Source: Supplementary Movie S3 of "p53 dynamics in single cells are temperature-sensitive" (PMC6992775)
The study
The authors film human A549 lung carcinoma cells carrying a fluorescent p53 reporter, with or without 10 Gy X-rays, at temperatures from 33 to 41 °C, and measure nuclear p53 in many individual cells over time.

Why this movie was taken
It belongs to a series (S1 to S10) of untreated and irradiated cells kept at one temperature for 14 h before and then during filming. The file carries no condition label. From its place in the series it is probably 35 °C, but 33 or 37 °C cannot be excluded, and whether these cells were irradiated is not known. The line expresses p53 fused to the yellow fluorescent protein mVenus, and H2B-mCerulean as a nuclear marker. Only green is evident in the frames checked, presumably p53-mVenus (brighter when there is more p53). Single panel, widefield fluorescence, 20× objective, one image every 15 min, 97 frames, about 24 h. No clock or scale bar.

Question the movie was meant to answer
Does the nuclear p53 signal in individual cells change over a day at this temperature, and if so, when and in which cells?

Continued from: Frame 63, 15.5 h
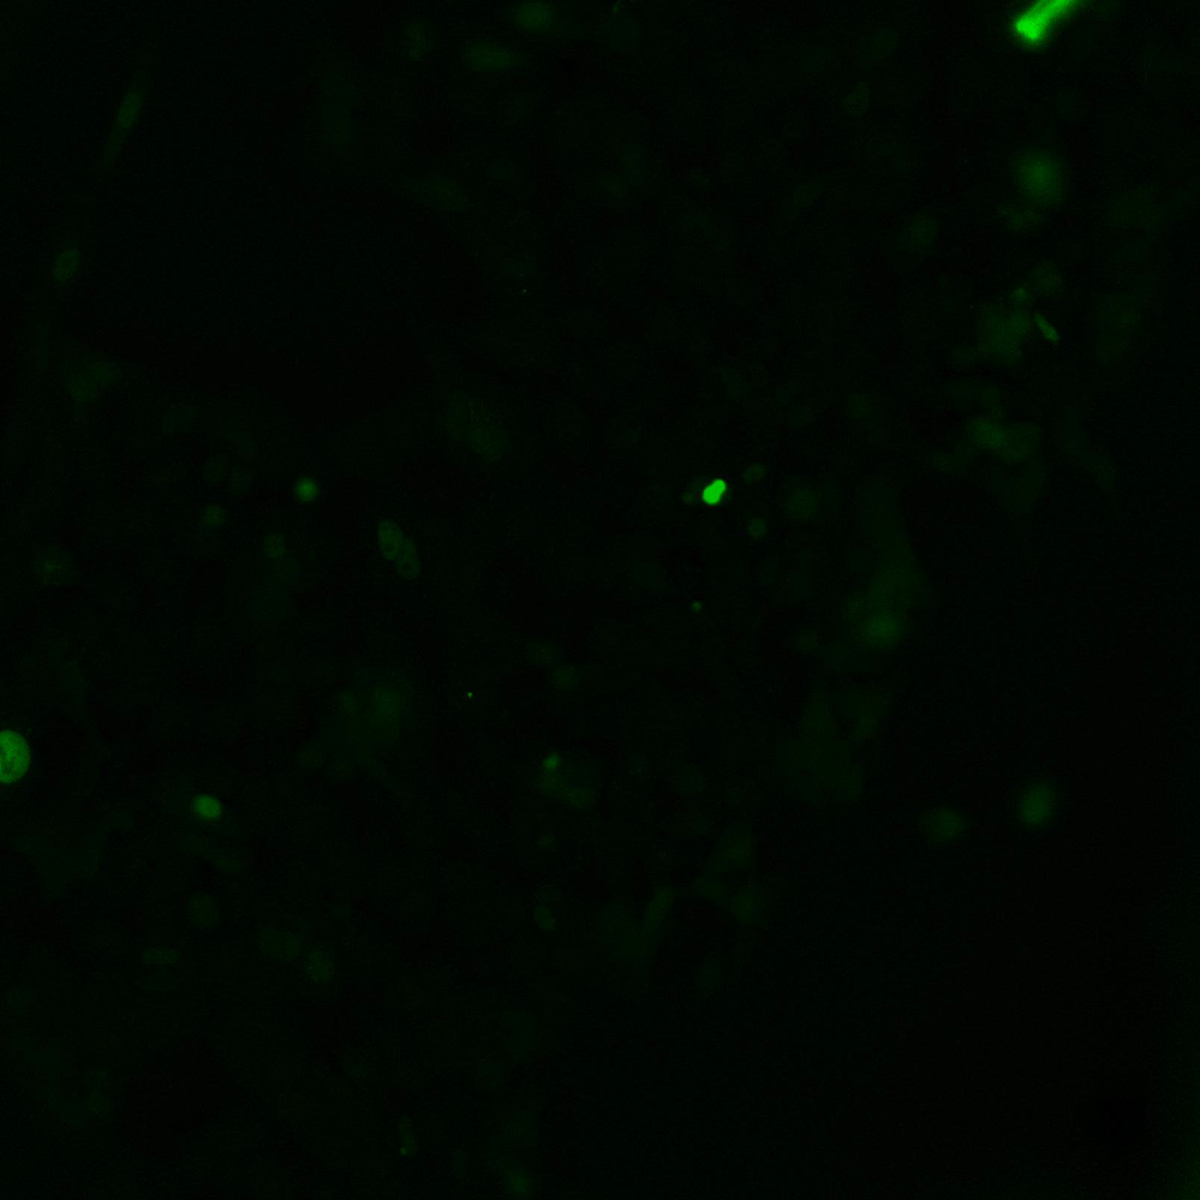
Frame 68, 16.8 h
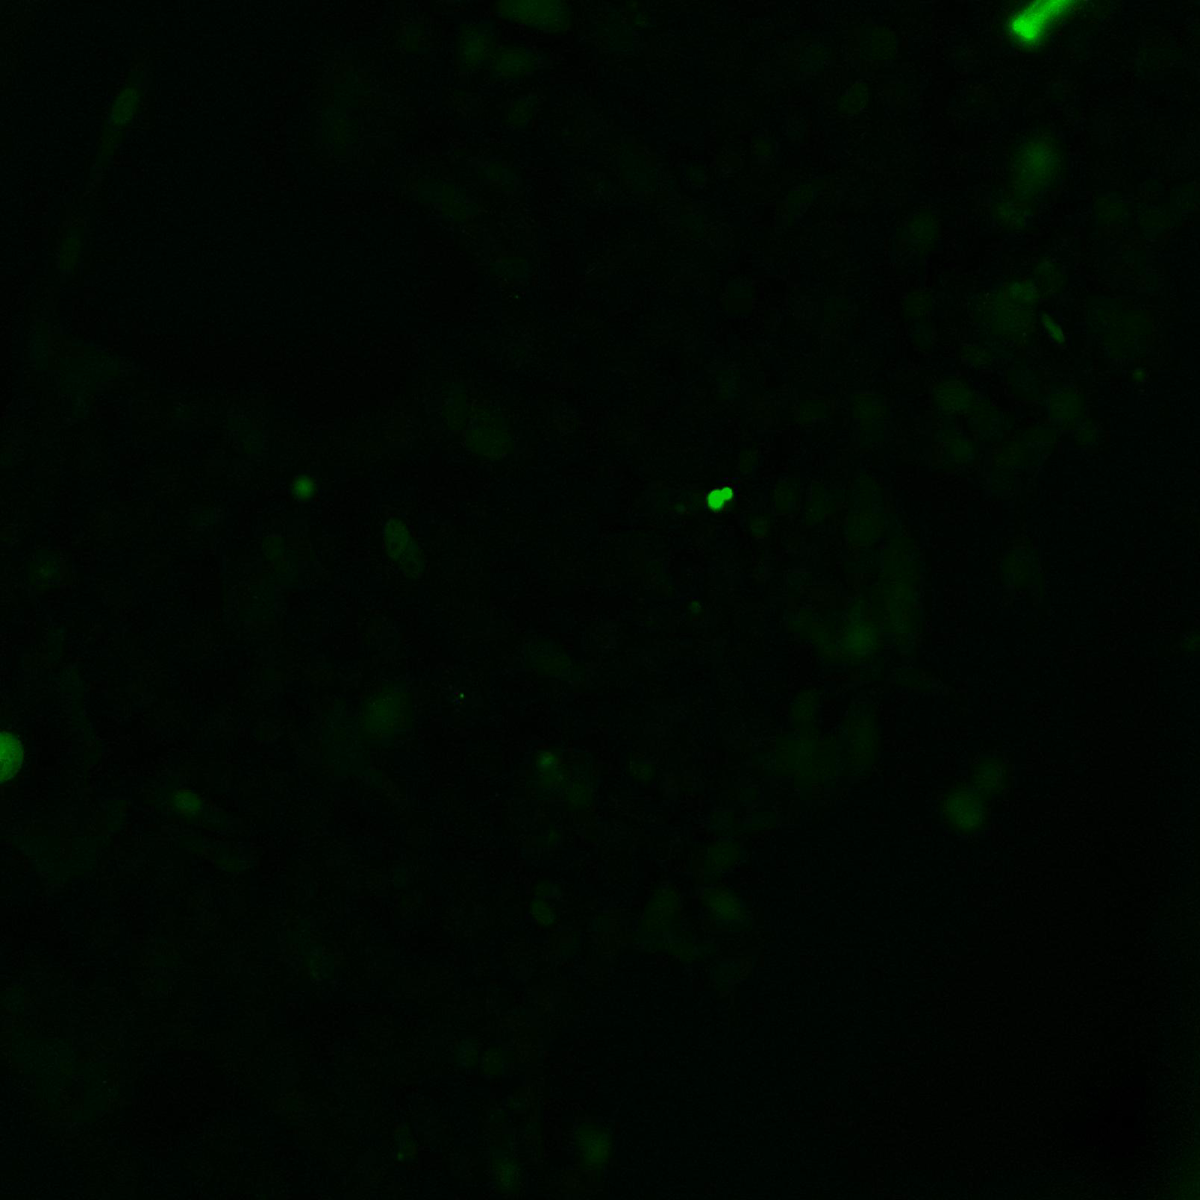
The compact lower-left nucleus now enters a falling phase, while the colony keeps dividing without a shared p53 rise. Its total signal drops by about a third by 16.5 h as it moves toward the marginal nucleus, which stays bright though now partly out of view. A fall this fast, after a rise of about three hours, fits p53 degradation overtaking synthesis, although tilt or focus could contribute.

Four cells complete mitosis within an hour. One right of the fragmented nucleus and one below it, near the free edge, are round at 15.8 to 16.0 h, paired at 16.2 h, then fade as the daughters probably flatten. A third, near the upper margin, is round at 16.2 h and paired by 16.5 h. A fourth, near the lower margin, is round at 16.5 h and paired by 16.8 h.

The fragmented nucleus separates into two distinct beads by 16.0 h, which touch again by 16.8 h, so its pieces remain unfused.

In the open space, the two compact cells converge, touch by 16.2 h and stay together while turning, probably adhering. Another faint cell travels outward from the colony.

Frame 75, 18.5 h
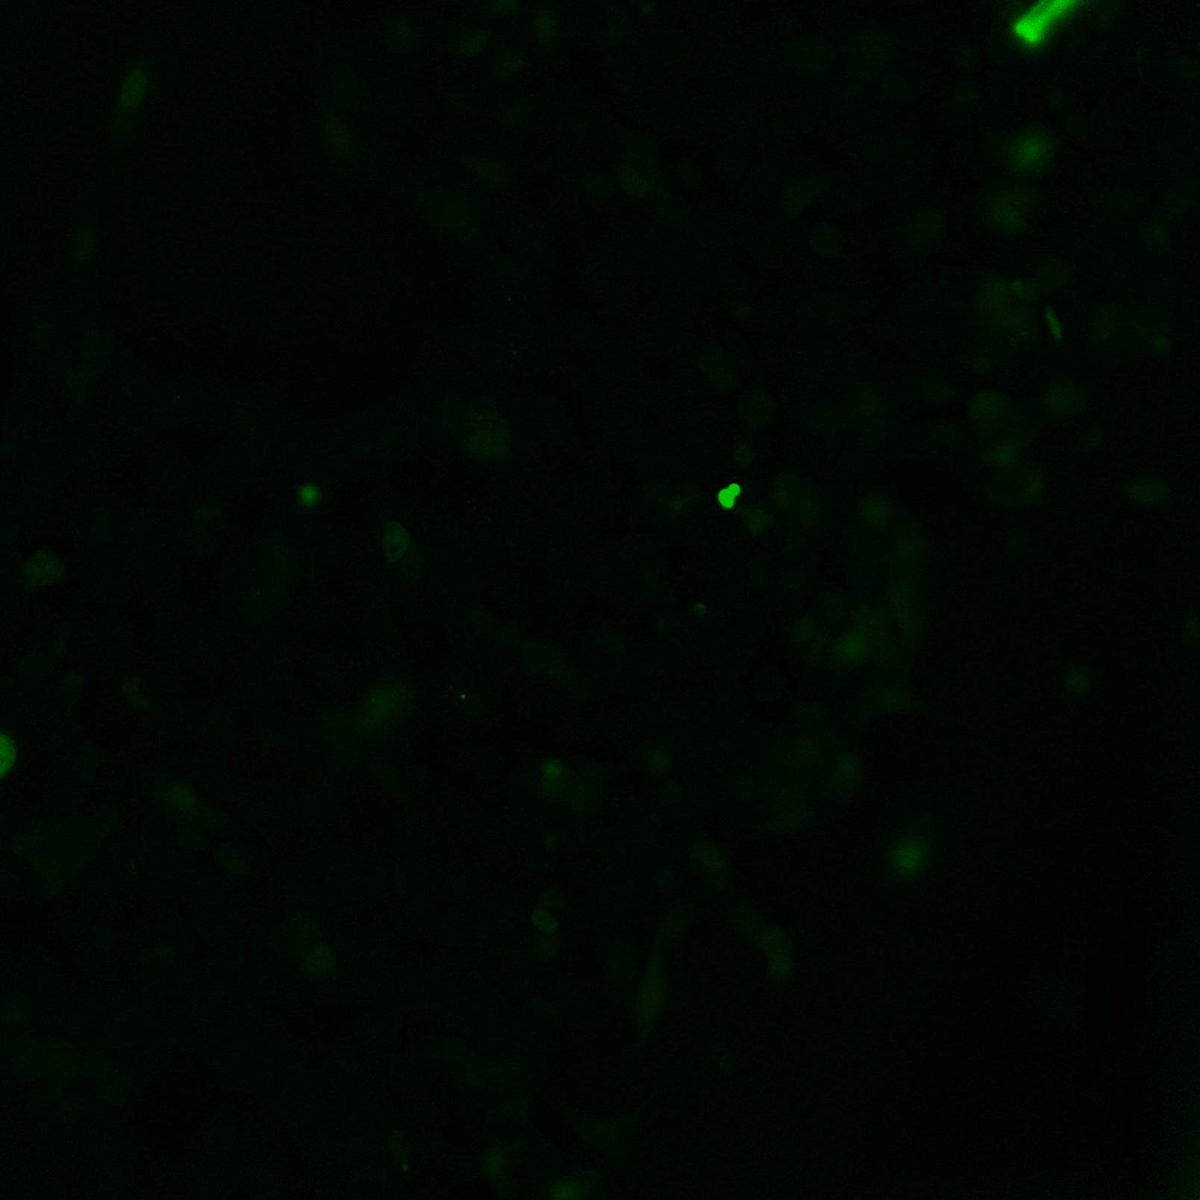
The colony goes on dividing while cells at the free edge migrate, and nuclear p53 still does not rise across the population. In the upper middle of the colony, a cell is round at 16.8 to 17.0 h and two bodies by 17.2 to 17.5 h. Near the lower margin, another rounds by 17.8 h and elongates by 18.0 h, probably dividing, and two more cells right of the middle are round at 18.5 h.

The compact lower-left nucleus falls to about a third of its maximum near 15.8 h, a level it has reached twice before, so its swings look recurrent. One nucleus near the left border has been brightening gradually for several hours; p53 accumulation is possible, but its whole body is also contracting. In the touching pair, one nucleus fades while its partner keeps dark nucleoli. The marginal nucleus stays high as it slips from view.

The two adhering cells in the open space turn and move toward the colony. Only one compact body is clear by 18.0 h, so its partner has probably flattened or slipped beneath it; fusion cannot be inferred. The faint outward-travelling cell elongates, then draws itself compact by 18.5 h. At the colony's lower edge, two cells stretch into outward-pointing spindles, probably pulling on new adhesions while their rears stay attached.

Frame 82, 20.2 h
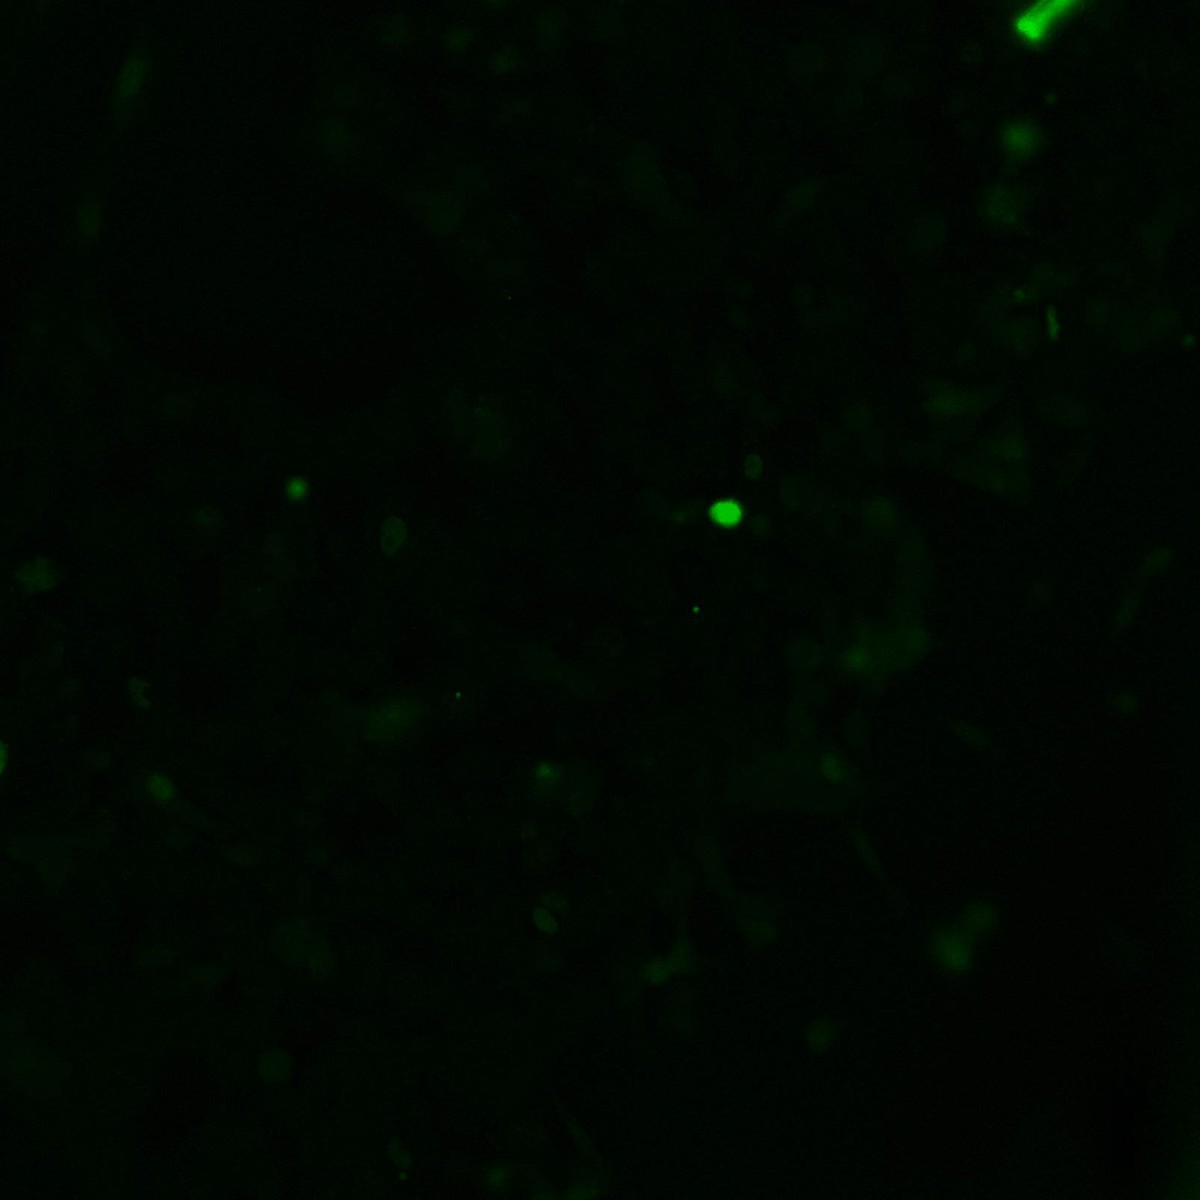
The colony divides in a burst while the free edge keeps remodelling, and nuclear p53 shows no shared rise. Two cells right of the middle that were round at 18.5 h are pairs by 19.0 h. In the lower-left part of the colony, several close neighbours round up around 19.2 h and become pairs between 19.5 and 19.8 h; their daughters fade by about 20.2 h as they flatten. Such clustering may mean that they are relatives still cycling nearly in step.

The compact lower-left nucleus is rising again: its total signal grows about 1.5-fold from its low near 18.8 h as its outline sharpens, so focus may contribute but the upturn repeats earlier ones. A small nucleus above the fragmented one becomes clearer. The two beads turn, then look like one broader oval from 19.8 h; overlap or focus need not mean fusion.

In the open space, the compact body elongates at 18.8 to 19.0 h, contracts by 19.5 h, then appears as two touching cells by 19.8 h, which move away from the colony. Reappearance of the hidden partner is the simplest explanation, though division is possible. Of the two spindle cells, one shortens but keeps a thin link to the colony. The other resolves into two bodies near 19.0 h; one stays tethered while the other travels outward. Another edge cell extends a thin process.

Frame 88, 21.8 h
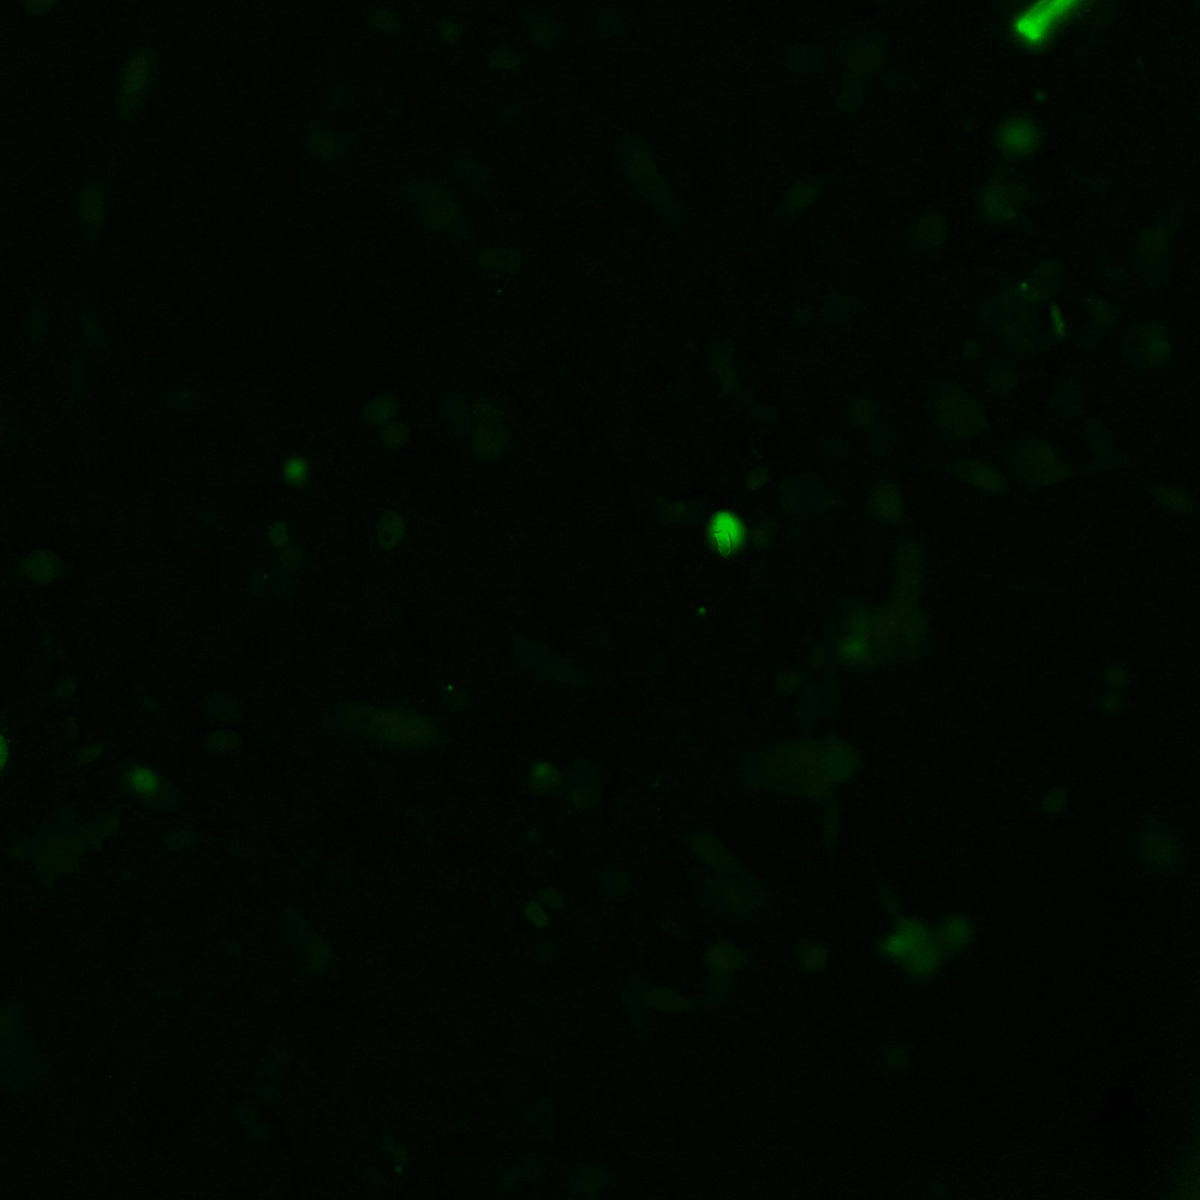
The colony keeps dividing, and nuclear p53 still shows no shared rise. In the left half of the colony, one cell appears round at 21.2 to 21.5 h and another at 21.5 h; both are pairs by 21.8 h, probably new daughters.

The compact lower-left nucleus completes another rise, to about 2.5 times its low near 18.8 h. Its highs near 4.5, 9.8, 15.8 and now 21.8 h lie five to six hours apart, close to the spacing expected of p53 pulses from delayed MDM2 feedback, although focus changes may exaggerate them. Beside the touching pair, a small nucleus in the cell that was brightly multinucleate at the start also begins to gain signal. The small nucleus above the fragments fades again.

The free edge shows migration by stretching and recoil. One outward-moving cell thins into a streak by 21.2 h, then is compact and farther out by 21.5 h, probably after its rear adhesions release. Another shortens and settles beside a neighbour. The adhering pair moves outward until 21.0 h, then turns back; by 21.5 h it meets the tethered spindle's tip and looks three-lobed, perhaps through a new contact or a third cell.

The fragmented nucleus rounds into a larger body with dark streaks at its edge, too faint to tell whether its pieces stay separate.

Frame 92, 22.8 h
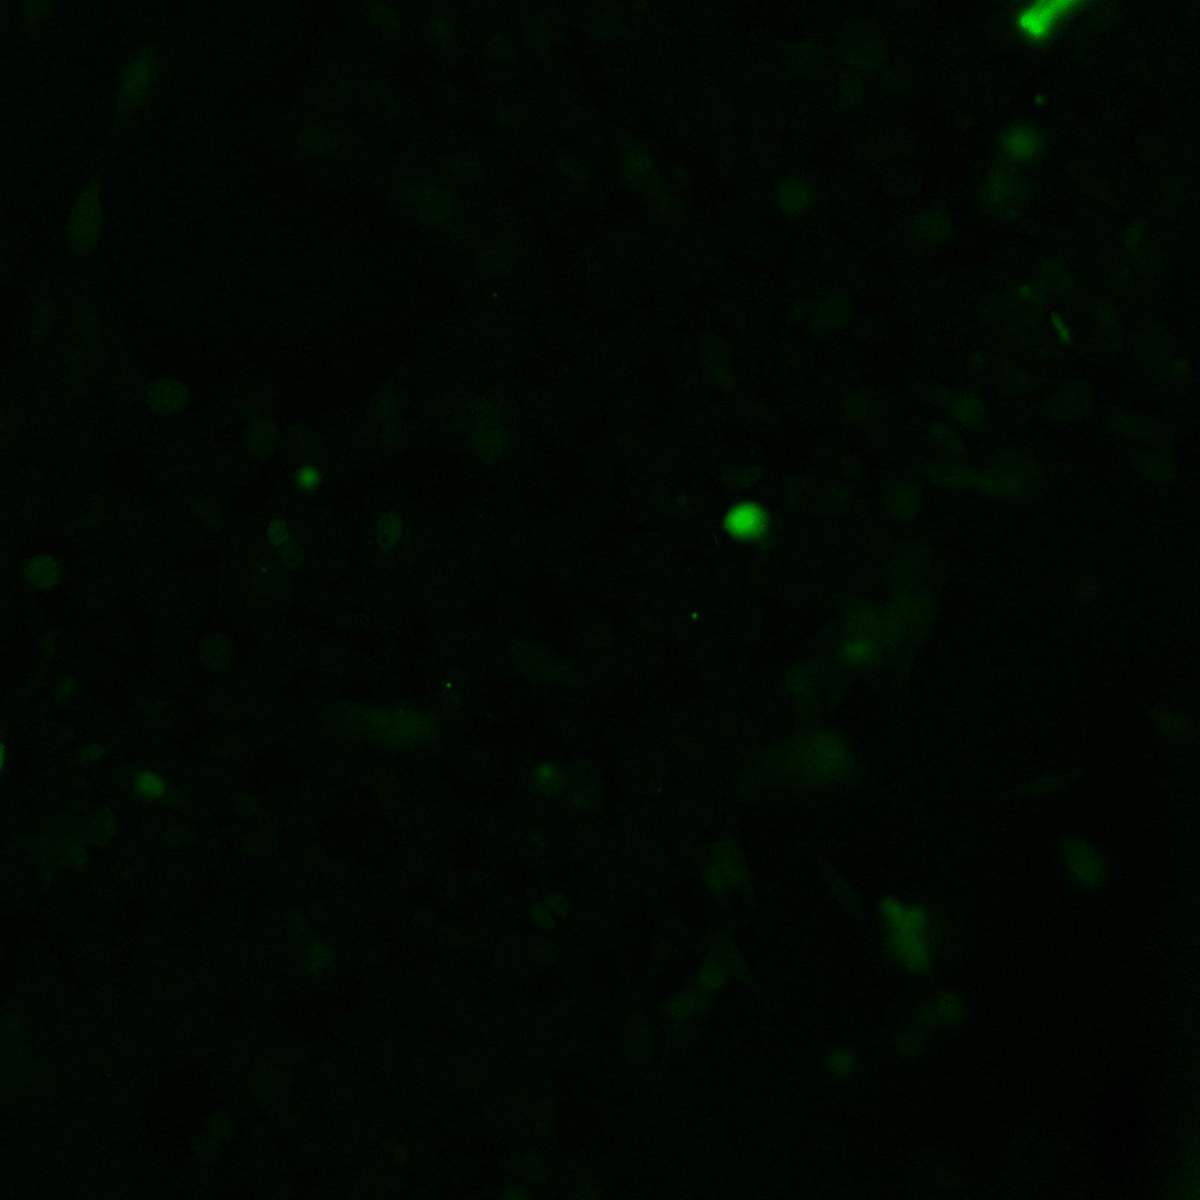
A few nuclei in the left half brighten individually, but this does not establish a shared p53 response. The small two-lobed nucleus beside the touching pair keeps gaining signal from about 21 h with sharper outlines, so p53 may be rising again in a cell that was bright at the start and then dim for most of the day. The compact lower-left nucleus has passed its latest high and begins to decline slowly.

The fragmented nucleus becomes a smooth blurred oval by 22.0 h while its total signal keeps growing. Blur alone spreads signal without adding to it, so the dead cell is probably swelling or lifting from the dish while still gaining reporter or autofluorescent material.

The colony still appears to be cycling. One new daughter pair, in the upper left of the colony, fades as its cells probably flatten, while the lower pair stays side by side. Near the top, an elongated cell becomes round by 22.5 h and remains round, perhaps entering mitosis; I see no division yet.

In the open space, the three-lobed cluster compacts by 22.2 h, then fainter bodies lie beside it by 22.8 h, suggesting that its contacts are temporary. A compact cell nearby stretches into a spindle by 22.2 h and keeps that shape, as in renewed migration. A hazy cell sharpens into an oval by 22.5 h, probably through settling or focus rather than p53 induction.

